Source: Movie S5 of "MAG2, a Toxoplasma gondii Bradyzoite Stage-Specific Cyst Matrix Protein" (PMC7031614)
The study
The authors study proteins of the cyst matrix, the material around bradyzoites (the slow-growing, latent stage) inside a cyst in a host cell. They use fluorescence recovery after photobleaching (FRAP) to examine protein mobility in the cyst.

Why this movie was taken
It is a control with mScarlet that is not fused to a matrix protein. Pru-strain parasites in human foreskin fibroblasts were induced to bradyzoites for 4 days (pH 8) and imaged live at 37°C. Red: mScarlet with the CST1 promoter region and signal peptide, designed to be secreted into the cyst matrix. Green: GFP in the bradyzoite cytosol (LDH2 promoter). Panels, left to right: red, green, merge. The purple circle marks the bleached area. By the methods, three images precede bleaching with 488 and 561 nm light, then images are taken every 2 s for about 1 min. The printed clock is in seconds; playback is 1 frame per second. No scale bar is visible.

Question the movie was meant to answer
How does each fluorescence signal behave over time, inside and outside the circled area, after bleaching?

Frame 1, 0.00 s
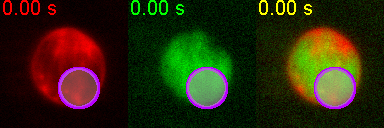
The system is a young Toxoplasma cyst: bradyzoites packed inside a parasitophorous vacuole within a human fibroblast, its membrane being remodelled into a cyst wall. The parasites secrete proteins that fill the space between them and the wall, forming the matrix. Here the CST1 signal peptide should send mScarlet through the secretory pathway into that space, while GFP stays in bradyzoite cytosol, sealed in by plasma membrane.

The two reporters already occupy largely complementary territories. GFP fills most of the cyst as a mass of crowded parasites, too closely packed or too blurred to count. mScarlet is strongest along the periphery and in a broad zone where the GFP mass is indented, with smaller patches elsewhere near the edge, as expected for matrix pooled around the parasites. Some of those patches could instead be protein still inside parasite secretory compartments.

This is the pre-bleach state: both signals are present in the circle, whose pale tint is the overlay. Bleaching will test whether mScarlet, lacking a matrix-protein partner, diffuses freely through a connected matrix. If so, the circle should refill as the unbleached matrix dims. GFP should redistribute within each bradyzoite and perhaps into one partner: in another study, bradyzoites in in vitro cysts 1 to 6 days old were connected two by two, and this cyst is 4 days old [PMC5477499].

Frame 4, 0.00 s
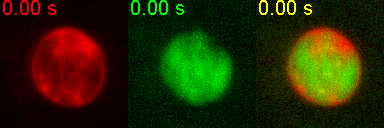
The cyst has not changed: the clock still reads 0.00 s, and losing the circle overlay only uncovers the target region before bleaching. That region is mostly parasite. GFP is bright there, marking bradyzoite cytosol, and mScarlet is weakest where GFP is strongest, toward the nearby cyst edge, as expected if the parasites' bodies exclude a secreted protein.

The mScarlet in the target lies mainly in a bright patch against the cyst periphery, a small spot beside it and a thin rim continuing around the edge. Fainter mScarlet streaks extend inward from the large pool at the GFP indentation, and are probably narrow matrix-filled gaps between bradyzoites, though out-of-focus light could contribute. If the rim and gaps are continuous, they give unbleached mScarlet a route from that pool into the target. A patch that stayed dark after bleaching would instead suggest protein held in a closed compartment or bound in place.

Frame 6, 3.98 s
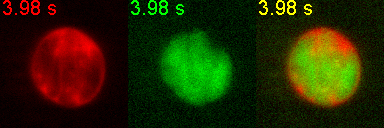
The cyst holds steady over these 4 s, which complete the three planned pre-bleach images. The bradyzoites keep their arrangement: the GFP mass retains its outline and indentation, and mScarlet still fills that indentation, the rim and the larger peripheral patches. Neither reporter dims obviously, so imaging alone costs little signal, and an abrupt loss in the circle can be attributed to the bleach.

This stability does not mean mScarlet is immobile. Freely diffusing molecules can exchange constantly while the pattern stays fixed, if the pattern is set by where the parasites leave space. Bleaching is needed to reveal that exchange.

A few of the smallest mScarlet spots, in the interior and near the edge, are fainter than at the start. They could be secretory compartments drifting out of focus, but the change is close to frame-to-frame flicker, so I would not call it an event.

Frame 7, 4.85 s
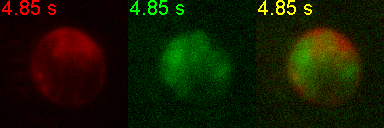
The bleach has destroyed much of the fluorescence in the target within 0.87 s, leaving the proteins there but dark. The bright mScarlet patch against the cyst edge is almost gone and the nearby GFP has faded deeply. The rest of the cyst keeps its outline, so this is loss of fluorophore, not movement of bradyzoites.

The loss reaches well beyond the target. mScarlet in the large pool at the indentation has dimmed clearly but kept its shape, as expected if mobile molecules passed through the beam and mixed through a connected matrix during the bleach. GFP argues for caution: it also fades outside, though unevenly, staying brightest in the parasites far from the target. Because membranes should confine GFP, some of this probably reflects stray bleaching light, bradyzoites extending into the target, or shared cytosol. The distant mScarlet drop therefore cannot be credited to diffusion alone. Refilling of the target by mScarlet, with further dimming of the pool, would be stronger evidence.

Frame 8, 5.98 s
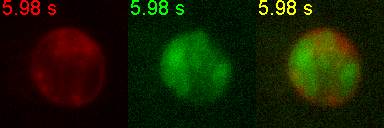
Unbleached mScarlet is already flowing back into the target, only 1.13 s later. The target rises from about 20% to 37% of its pre-bleach level and its peripheral patch is visible again, while the large pool at the GFP indentation falls from 53–60% to 45–51%. The matrix had been depleted in proportion to its nearness to the target, and that gradient has now almost collapsed, which is what diffusion through a connected matrix predicts. The loss seen elsewhere covers only about half the gain, so the rest probably came from matrix above or below the focal plane or from some dye recovery. Dye recovery alone is too small: in this study's cysts with mScarlet fused to MAG1 or MAG2, only 3–6 percentage points returned over a similar interval. New secretion would be too slow.

One small mScarlet spot beside the patch, inside the target, does not return. It was probably a closed compartment within a parasite, such as a secretory organelle, cut off from the matrix, although it was already fading slightly before the bleach.

GFP behaves differently: it brightens across the cyst, including in bradyzoites far from the target (about 69% to 86%). With no brighter source to supply them, this is probably GFP leaving a reversible dark state. Much of the distant GFP loss was therefore temporary. Between the brighter parasites flanking the target, GFP stays low, consistent with bleached protein confined by parasite membranes. Because of this rebound, a GFP gain in the target is not by itself evidence of exchange between parasites.

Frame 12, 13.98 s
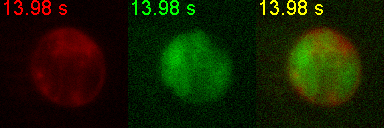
The secreted mScarlet has largely finished redistributing. Over these 8 s the target's peripheral patch gains little more and the large pool keeps its shape with no clear further drop, so most of the exchange took place within the first second or two after the bleach. The mobile mScarlet has probably evened out across the connected matrix. The patch staying below its pre-bleach level fits a small cyst whose shared supply was depleted, although an immobile fraction cannot be excluded.

GFP now shows movement of its own. In the parasite region beside the target, on the indentation side, the bright focus fades mostly within about 4 s, while the dimmer part toward the target brightens until the gradient is nearly flat. This paired loss and gain points to cytosolic GFP mixing within a partly bleached bradyzoite, or between parasites sharing cytosol, beyond the general rebound noted earlier. The bright parasites on the opposite side keep their GFP, and the central zone stays dimmer, so membranes still prevent cyst-wide mixing.

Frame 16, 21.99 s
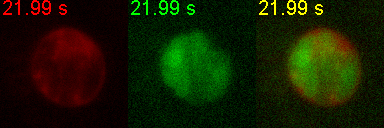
The cyst's two compartments have finished redistributing and now behave differently. Over these 8 s, mScarlet in the target's peripheral patch does not climb back, and patch and pool at the indentation both fade by only a few per cent, in step. A shared fade is what repeated imaging would cause; exchange would make one gain as the other lost. This supports a finished exchange within a depleted matrix, with no sign of a slower second wave from tightly bound protein being released.

GFP keeps its contrast: the central parasite zone remains darker than the bradyzoites flanking it, most steeply toward the far flank, about 17 s after the bleach. Free GFP typically crosses a few micrometres of cytosol within seconds, so this lasting step fits plasma membranes separating parasites, although differences in focus could contribute.

One small mScarlet spot at the cyst edge, away from the target, has kept roughly four-fifths of its pre-bleach contrast, whereas the matrix at that distance has dropped to less than half. It has not shared in the matrix's loss, so it is probably a closed compartment within a parasite or bound material. Its dip in the last frame lies close to its usual flicker and is not evidence of release.

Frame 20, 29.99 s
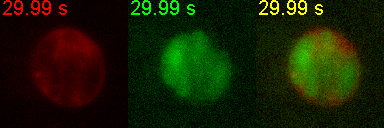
The cyst shows no further redistribution of either reporter. About 25 s after the bleach, mScarlet in the target's peripheral patch shows no gain, and the patch and the pool at the GFP indentation continue the same slow fade, a few per cent in 8 s. GFP in the unbleached flank holds steady, so the cyst is not leaving focus. In this study's cysts with mScarlet on MAG1 or MAG2, distant mScarlet fades similarly, so imaging is the likely cause, not leakage from the cyst. Because most of the exchange took only a second or two, an unchanging ratio between compartments is what a depleted, well-mixed matrix should show. New secretion and release from binding sites add nothing detectable on this timescale.

The central parasite zone remains darker in GFP than its neighbours. It was as bright as the far flank before the bleach, so thickness cannot explain this; membranes keeping bleached and unbleached cytosol apart remains the better reading. Within the far flank, the bright focus has kept about the same share of its GFP as the parasites around it and was already brighter than them before the bleach. It is therefore probably a thicker or overlapping parasite.

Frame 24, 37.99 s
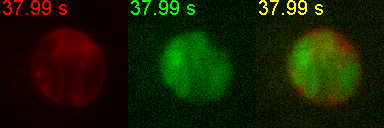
The compartments stay in the same balance about 33 s after the bleach. mScarlet in the target's peripheral patch does not climb, and it and the pool at the GFP indentation go on fading slowly together, now by roughly a tenth since the first second after the bleach. The remaining deficit in the target is therefore not being repaired by slow exchange. A depleted, well-mixed matrix still explains most of it, although a small fraction held for longer than the movie would look the same.

The GFP step also holds: the far-flank bradyzoites keep about 85% of their starting GFP and the central zone little more than a third, and the focus on the far flank has not spread into it. A faint mScarlet streak runs lengthwise along that step, where it also lay before the bleach. It is probably a matrix-filled gap between parasites, and its match with the GFP border supports separate, membrane-bound cytosols.

The small mScarlet spots at the edge and in the interior show no clear step in these 8 s, so they give no evidence of secretion.

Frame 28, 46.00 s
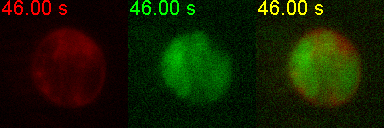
The compartments stay in balance about 41 s after the bleach, with neither reporter shifting between them. mScarlet in the target's peripheral patch does not climb, and it and the pool at the GFP indentation keep fading slowly in parallel, as imaging would cause. The early, fast exchange remains the only mScarlet redistribution seen in this movie.

In the far-flank bradyzoites, the GFP focus varies only within frame-to-frame noise, and the central zone stays at little more than a third of its starting GFP. There is no sign of GFP crossing between parasites at this border.

The faint lengthwise mScarlet streak along the border is still in place, though noise makes it hard to see in any single image. A gap that holds its position for over 40 s, before and after the bleach, is what a stable matrix-filled space between two parasites should look like, and it agrees with the persistent GFP contrast.

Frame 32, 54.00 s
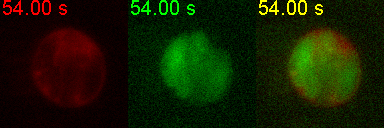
The compartments stay in balance about 49 s after the bleach, with neither reporter moving detectably between them. mScarlet remains brighter in the pool at the GFP indentation than in the target's peripheral patch, but it was brighter there before the bleach too. Against their own starting levels the two are close: about 35% in the patch and 38–42% in the pool. The brightness difference therefore probably reflects more matrix in the light path at the pool, not trapped protein. The remaining shortfall in the patch, around a tenth compared with the nearest-matched part of the pool, has not closed since shortly after the bleach. It leaves room for only a small matrix fraction that does not exchange.

Over the parasite bodies the shortfall near the target is larger. Some of that mScarlet is probably still inside parasite secretory compartments, which cannot exchange with the matrix, though GFP light leaking into the mScarlet image could contribute.

The far-flank GFP focus stays in place and within noise. The central bradyzoite zone stays darker than its flanks, still consistent with membranes blocking GFP exchange between most parasites.

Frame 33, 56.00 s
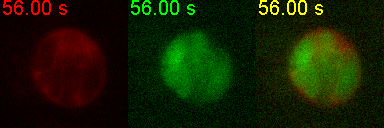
The compartments end in the balance they reached within seconds of the bleach, about 51 s ago. mScarlet has faded by roughly 15% since then in both the target's peripheral patch and the pool at the GFP indentation. The fade is shared and their ratio is unchanged, so it fits imaging loss and adds nothing to the fast early exchange. The small spot inside the target has not come back, as expected for mScarlet enclosed within a parasite.

The far-flank GFP focus differs from 2 s ago only within noise. mScarlet is low over this focus, which fits a parasite body that excludes matrix and fills much of the light path there.

Overall, secreted mScarlet behaves as a largely mobile protein in a connected but limited matrix. GFP mixes locally, then keeps its step between the central zone and the far flank, as expected if plasma membranes separate most bradyzoites. A small non-exchanging mScarlet fraction remains possible.

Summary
Bradyzoites crowd a 4-day cyst inside a fibroblast. Their cytosolic GFP should be sealed in by plasma membranes, whereas secreted mScarlet mainly occupies the rim, peripheral patches and a large pool where the parasite mass is indented. Both patterns hold steady before the bleach (0–3.98 s). At 4.85 s the target keeps about 20% of its mScarlet and 15% of its GFP, and mScarlet in the distant pool has also dropped to 53–60%. By 5.98 s mScarlet in the target has risen to 37% while the pool has dimmed to 45–51%, as expected if mobile protein shares a connected, limited matrix. A small mScarlet spot inside the target never returns, and one at the far edge loses little, so both were probably closed compartments or bound material. GFP rebounds across the cyst, probably in part from a reversible dark state. By 13.98 s a GFP gradient beside the target has largely flattened, suggesting local cytosolic mixing. From then to 56.00 s little more redistributes: mScarlet fades slowly and nearly evenly, probably from imaging, and the central parasite zone keeps little more than a third of its GFP against about 85% in the far flank, consistent with membranes separating most bradyzoites.

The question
The movie answers this well for mScarlet and partly for GFP. Inside the circle, mScarlet falls sharply (4.85 s), partly recovers by 5.98 s, then only fades slowly. Outside, the pool dims at 4.85 and 5.98 s and then fades in parallel with the circle. In this study's cysts with mScarlet on MAG1 or MAG2, the target refilled only to about a fifth to a quarter of its starting level in the same minute, and slowly, so the fast return here reflects free mScarlet and not dye recovery. GFP also falls inside the circle and, less evenly, outside. It rebounds in both by 5.98 s and mixes locally by 13.98 s, but remains uneven to 56.00 s. Reversible darkening still blurs exchange and photophysics for GFP. The early frames are too sparse for a rate. The target's peripheral patch ends within about a tenth of the nearest-matched part of the pool, each against its own starting level, so any immobile matrix fraction is small.

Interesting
1. The GFP gradient beside the target flattens within seconds. Cytosol may be mixing within one bradyzoite or between a connected pair; in another study, bradyzoites in cysts 1 to 6 days old were connected two by two and later separated [PMC5477499]. I am fairly confident of the flattening, but not of a connection. Bleaching one of two neighbours outlined by a membrane marker, in young and older cysts, would test this.

2. mScarlet collects most strongly at the indentation in the parasite mass. This could be a matrix reservoir left by uneven parasite packing, or a site of preferred secretion. The pool is clear; its cause is not. Three-dimensional stacks, electron microscopy and tracking as cysts grow could separate these.

3. At 4.85 s the matrix is depleted in a gradient, from under a fifth of its mScarlet near the target to over half far away, and by 5.98 s it is nearly level at 39–48%. The matrix is probably one small, continuous fluid space. I am fairly confident, because mScarlet far from the target fell only 12–22% in the MAG1 and MAG2 cysts, which suggests stray bleaching is the smaller part here. Repeated bleaching at one point would show whether every pocket drains and which spots stay closed.

